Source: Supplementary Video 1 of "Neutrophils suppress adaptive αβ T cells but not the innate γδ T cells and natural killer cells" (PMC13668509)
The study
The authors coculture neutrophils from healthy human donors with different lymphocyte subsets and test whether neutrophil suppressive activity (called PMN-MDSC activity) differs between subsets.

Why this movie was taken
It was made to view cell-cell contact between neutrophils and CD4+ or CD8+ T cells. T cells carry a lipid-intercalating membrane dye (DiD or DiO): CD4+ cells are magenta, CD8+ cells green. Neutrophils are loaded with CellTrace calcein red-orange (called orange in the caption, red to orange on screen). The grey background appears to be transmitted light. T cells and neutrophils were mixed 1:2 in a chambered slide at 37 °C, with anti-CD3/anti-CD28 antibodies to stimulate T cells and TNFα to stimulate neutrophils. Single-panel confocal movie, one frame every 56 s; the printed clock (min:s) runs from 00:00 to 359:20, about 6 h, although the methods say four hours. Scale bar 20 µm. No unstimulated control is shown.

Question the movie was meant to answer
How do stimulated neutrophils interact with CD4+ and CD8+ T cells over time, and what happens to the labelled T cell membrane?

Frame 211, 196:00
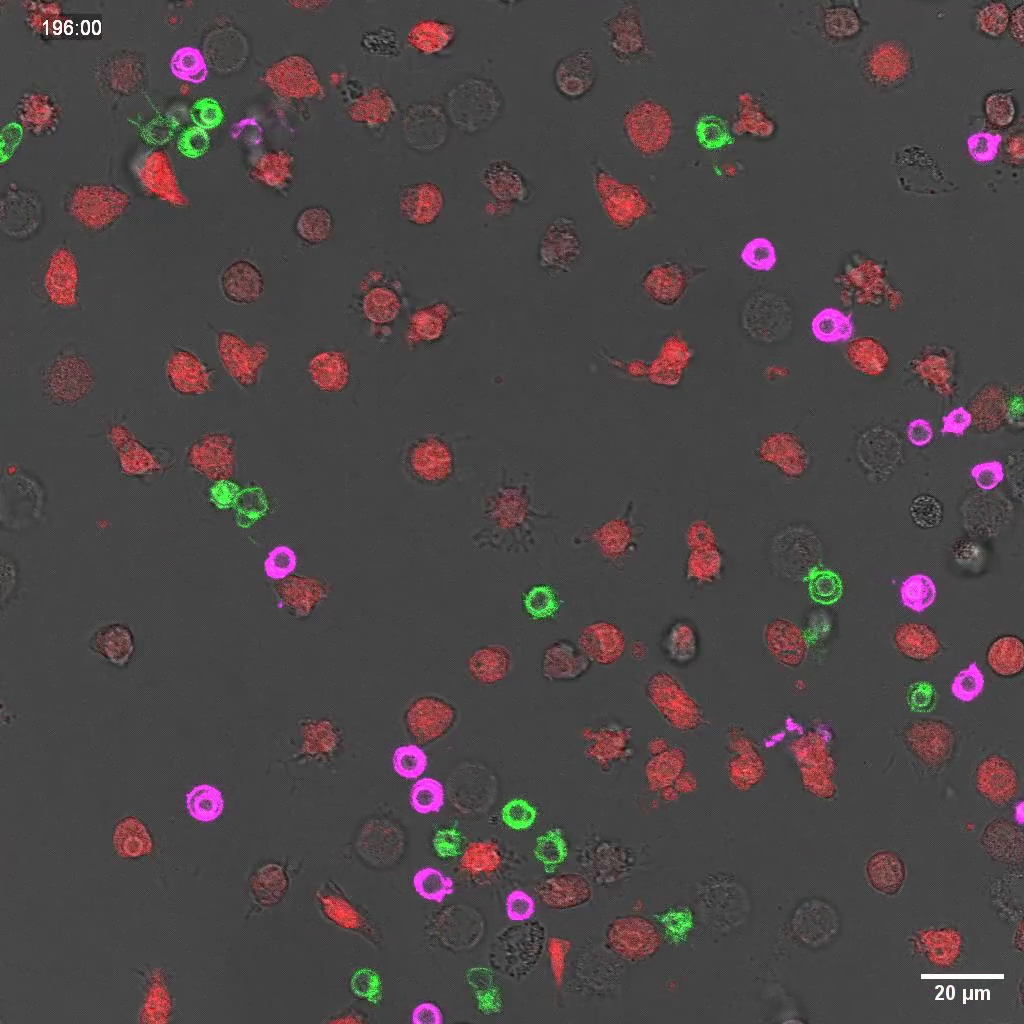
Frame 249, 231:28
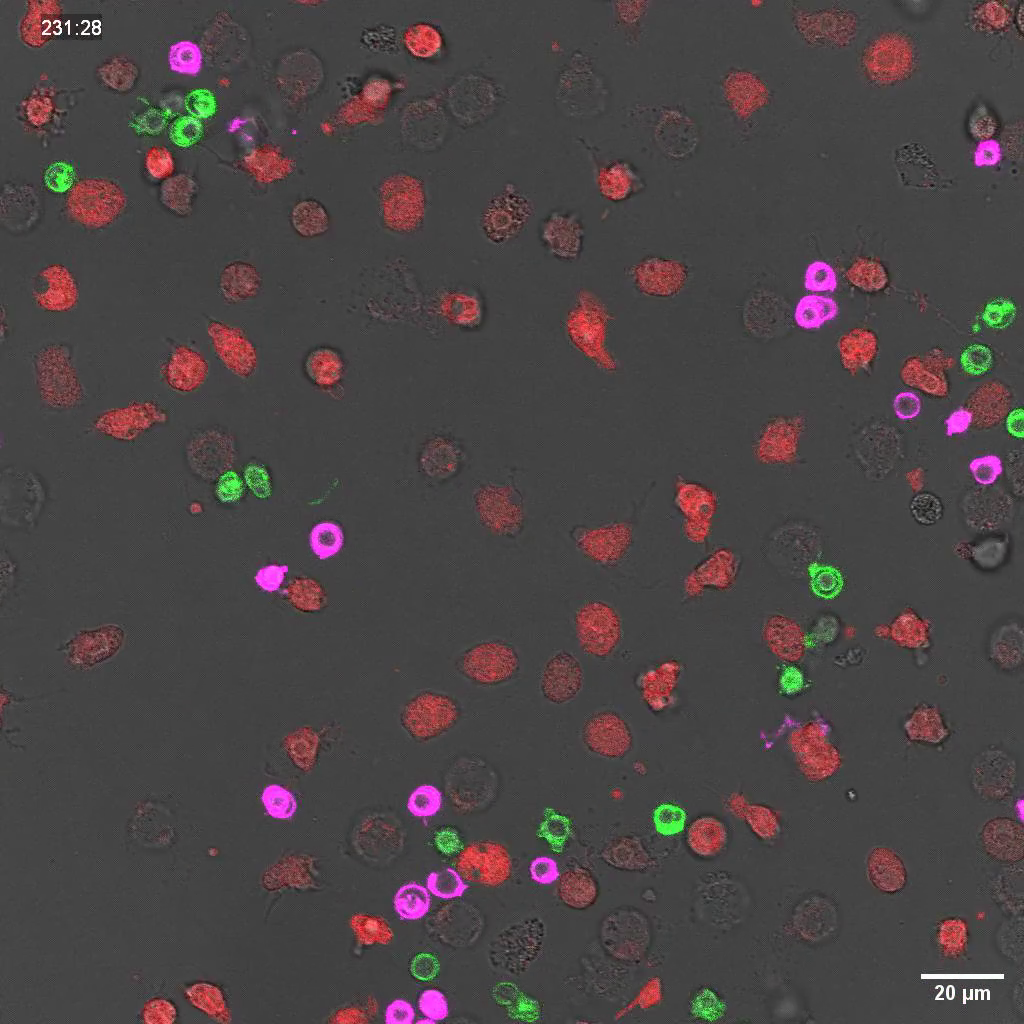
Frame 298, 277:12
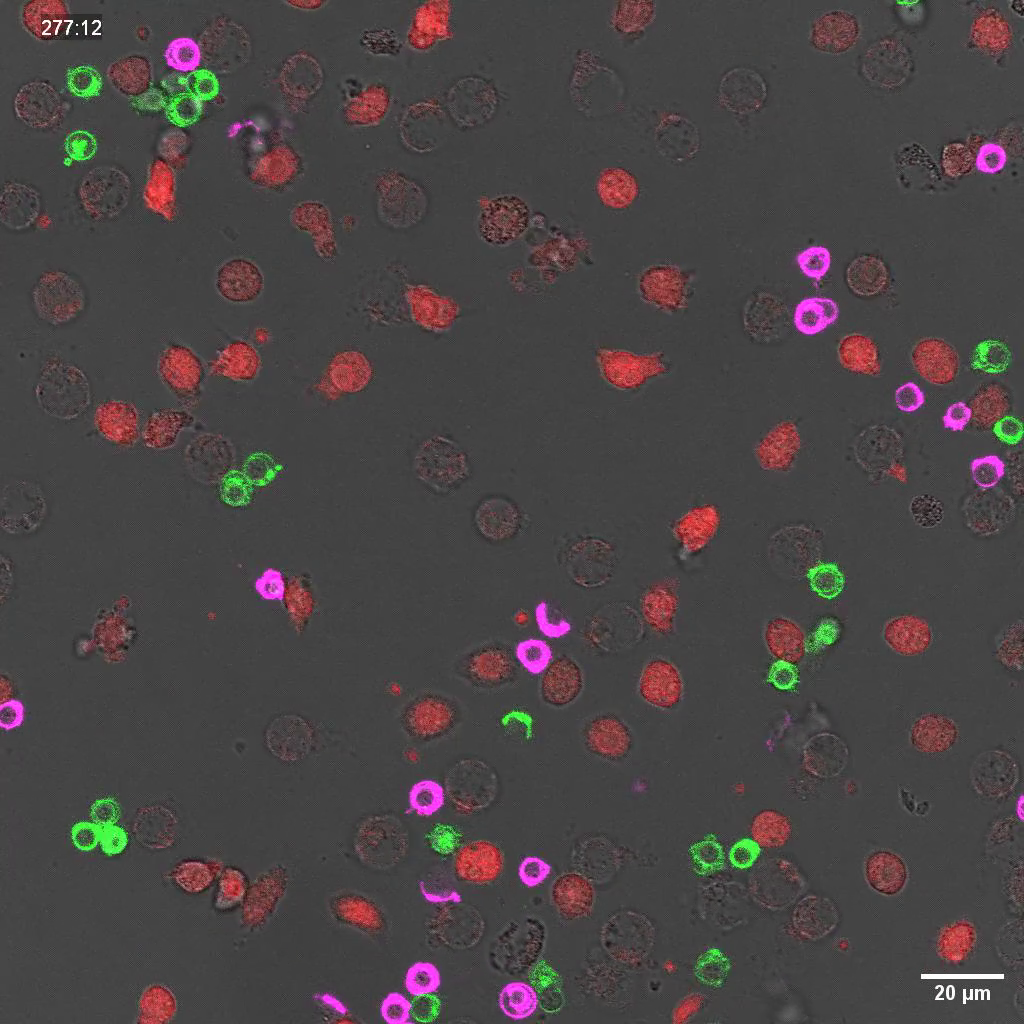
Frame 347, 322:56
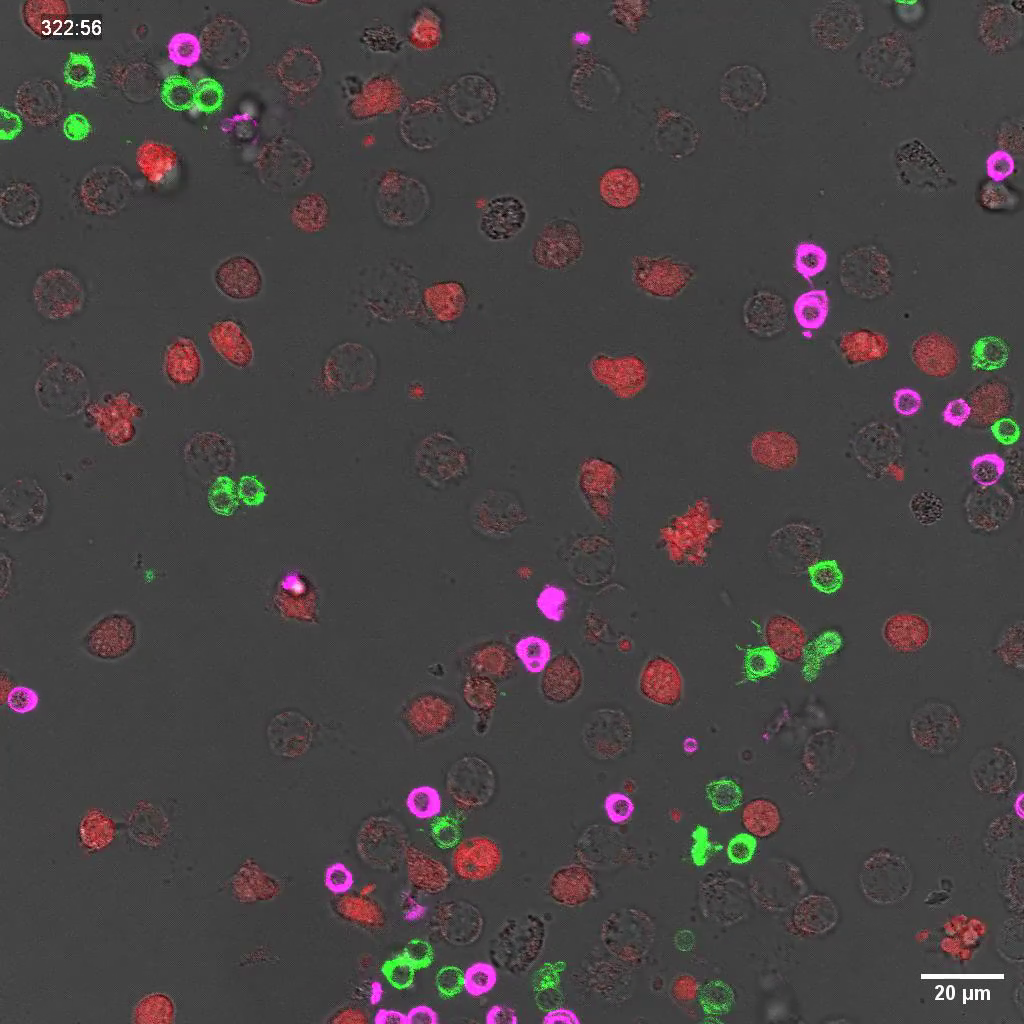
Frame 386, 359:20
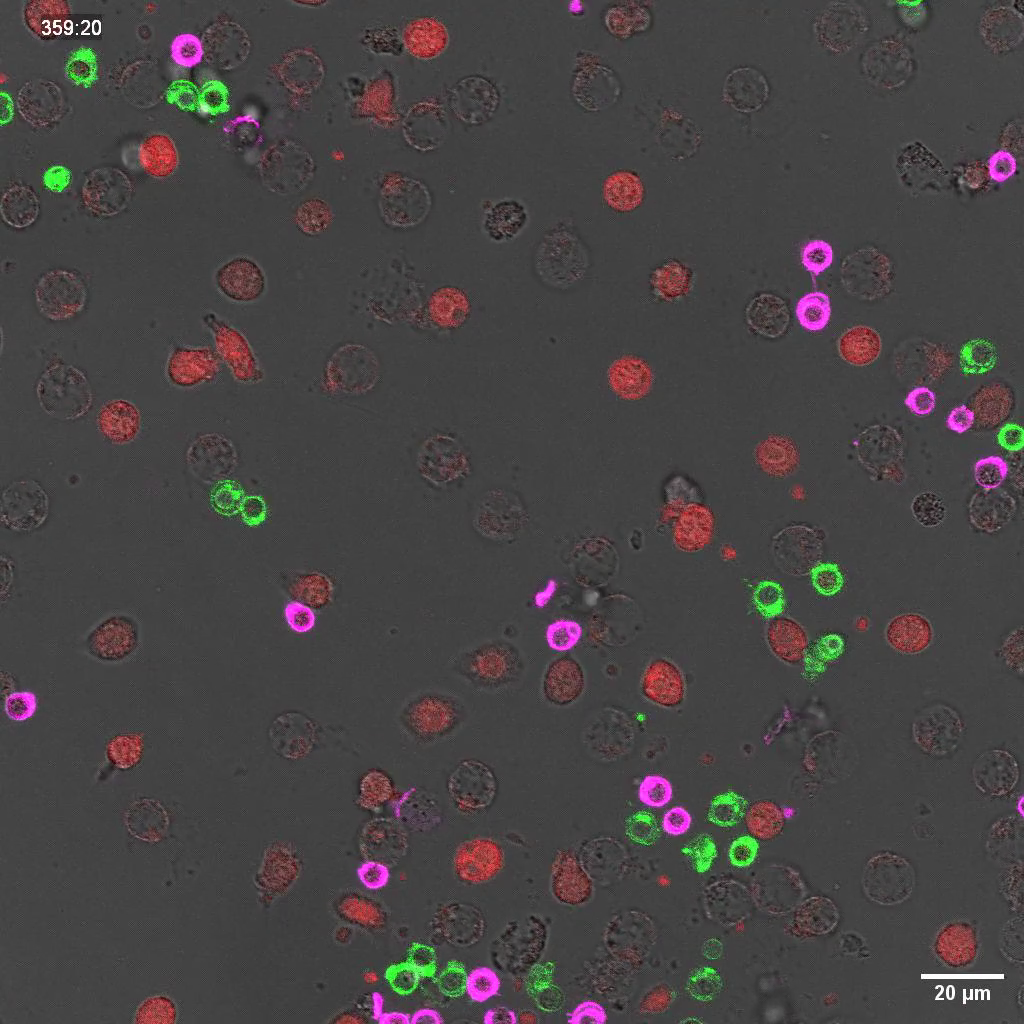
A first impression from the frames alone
Rounded neutrophils show smooth round internal profiles, in two cases before they lose calcein. Seen: at 287:28 one rounded neutrophil contains a sharp circular profile, and by 297:44 a pale, calcein-free disc occupies its position. A second neutrophil with an internal circle at 287:28 still holds calcein at 322:56 but is pale by 328:32. A third shows one or two round profiles at about 339-349 min and is still calcein-positive at 359:20. Known: in NET-forming and other lytic neutrophil death, the lobed nucleus can decondense and round up before the plasma membrane fails. Inference: the circles may be delobulated nuclei, a stage before rupture visible without a DNA dye. The earlier notes did not use this. Large vacuoles, or an ordinary rounded nucleus excluding calcein, could look the same.

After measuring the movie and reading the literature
Some bursting neutrophils first show a round body
In this one movie, 7 of 40 neutrophils that burst, and none of 29 that did not over the same kind of window, first showed a clear smooth circle about 4 µm wide; it may be a rounded nucleus, but no DNA dye was used to test that.

What is missing comes first. There is no DNA dye, no NET marker, no inhibitor and no unstimulated or unlit control, so neither the identity of the circles nor the kind of death can be tested here. What can be tested is whether the circles exist and whether they go with bursting.

They exist. Cell A carries a circle from about frame 273 to 310 and loses calcein at frames 312-313. Cell B carries one from at least frame 269 to 350, when it bursts. Cell C shows two circles that approach, touch and become one capsule, with calcein kept to the end. Two corrections apply. Focus cycles about every four frames and the circles are sharp only near one phase, so absence from a still means nothing. Many cells are spread, not round, while they carry the circle.

The link with bursting is suggestive and confined to a minority. Forty abrupt calcein losses were timed. Scored by eye in shuffled strips, 7 of 40 rupturing and 0 of 29 retaining cells had a clear circle, p=0.019. Without A and B it is 5 of 38 against 0 of 29, p=0.064; counting C against, 7 of 40 against 1 of 29, p=0.13. A ring template with a cut chosen afterwards scored high in 8 of 40 cells in the last 45 frames, 3 of 39 in the 45 before and none of 38 earlier, and in retaining cells only in C. Group medians do not differ.

Calcein is about equal inside and outside the circles, 0.98 on average in nine cells, against 0.43-0.44 for one vacuole in two frames. This disfavours vacuoles. The size, 3.4-4.3 µm, suits a rounded lobe or small nucleus, and C's joining pair looks like lobe fusion. In five of the seven clear cells the outline was visible by eye within about four frames of calcein half-loss; R17 is uncertain and R22 looks swollen and faint first. I infer rounded nuclei before lytic death, untested.

The source paper's passages that were read use the video only for trogocytosis. Supplementary Figure 1 was opened and does not bear on it. The nearest opened paper, Neubert 2018, already shows lobule merging, rounding and rupture with chromatin and lamin labels; checks agree. What is left is a new setting, and a possible late survival of a compact outline that final cell rounding could mimic. It is a modest lead for a DNA-dye repeat.

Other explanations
1. Ordinary nucleus or lobe in favourable focus, unrelated to death (about 18%). For: focus-gated visibility, equal medians, cell C intact. Against: high scores cluster before loss and are 0/29 in retaining cells in three windows. Those controls are not matched cell by cell in time or spreading.
2. Fluid vacuole or macropinosome (about 8%). For: round, smooth, and a real vacuole exists nearby. Against: it should exclude calcein; 0.98 v 0.43-0.44. That control is one vacuole in two frames, and chroma compression and out-of-focus light blunt the ratio.
3. Nucleus that excludes calcein (about 2%). Against: no exclusion.
4. Engulfed body (about 2%). Against: no T-cell dye seen in the circles; in C two join.
5. Noise or compression (<2%). Against: the same position recurs at successive in-focus phases.
Cause of death: necroptosis, pyroptosis, secondary necrosis and phototoxicity are not separable from NETosis here.

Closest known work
NEAREST, OPENED at passages: PMC6138659 (Neubert 2018). SAME: human neutrophils; lobules merge and become less distinct, chromatin expands, cell rounds, membrane ruptures. DIFFERENT: chromatin, membrane and lamin labels; PMA, LPS or ionophore; with PMA about 60 min from start of chromatin expansion to rupture. LEFT AS NEW: the same kind of sequence glimpsed without DNA dye in 7 of 40 rupturing cells of a TNFα/T-cell coculture.
PMC10486724 (opened at passages) and PMC10418979 (opened at passages): fusion or loss of nuclear segments is a stage before NET release with PMA or A23187.
PMC7502743 (opened): reply by Thiam and colleagues; NETosis events occur in order in single cells, beginning with DIC-visible microvesicle shedding. Their main paper PMC7132277, and PMC2063942, were requested but not available: leads only.
PMC5423591 (opened at passages): nuclear swelling first with PMA; TNFα reported as a NETosis inducer in five studies, little or none in two.
PMC6858304 (title/abstract only): classifies NETosis from nuclear images.
Ten or fewer searches found nothing on this sequence in a TNFα T-cell suppression coculture; that is not proof of absence.

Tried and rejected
Measurements against the reading:
- Group medians of ring score do not separate rupturing from retaining cells (p=0.21).
- 33 of 40 rupturing cells had no clear circle.
- Fisher p rises to 0.064 without A and B, and to 0.13 if C counts against.
- The blinding was imperfect (strips of rupturing cells often end in a sphere), and the controls in it all end at frame 345.
- The 0.65 template cut was post hoc.
- 3/39 cells already scored high 45-90 frames before loss, and B scored highest well before its last 45 frames, so the circle gives no fixed countdown.
- Cell C carries circles for about 40 frames without rupture.
- The transmitted-light brightness inside versus outside the circles had no consistent sign, so it gives no support for dense chromatin.
- The automatic tracker mostly missed the vacuole (ratios 0.63-1.30 where it missed); the exclusion control rests on the fixed-position test in two frames.
Also set aside: cell D (994,33), two possible circles, scored only 'possible'; and adding 'possible' circles, which gives 17/40 v 2/29, p=0.001, is not relied on.

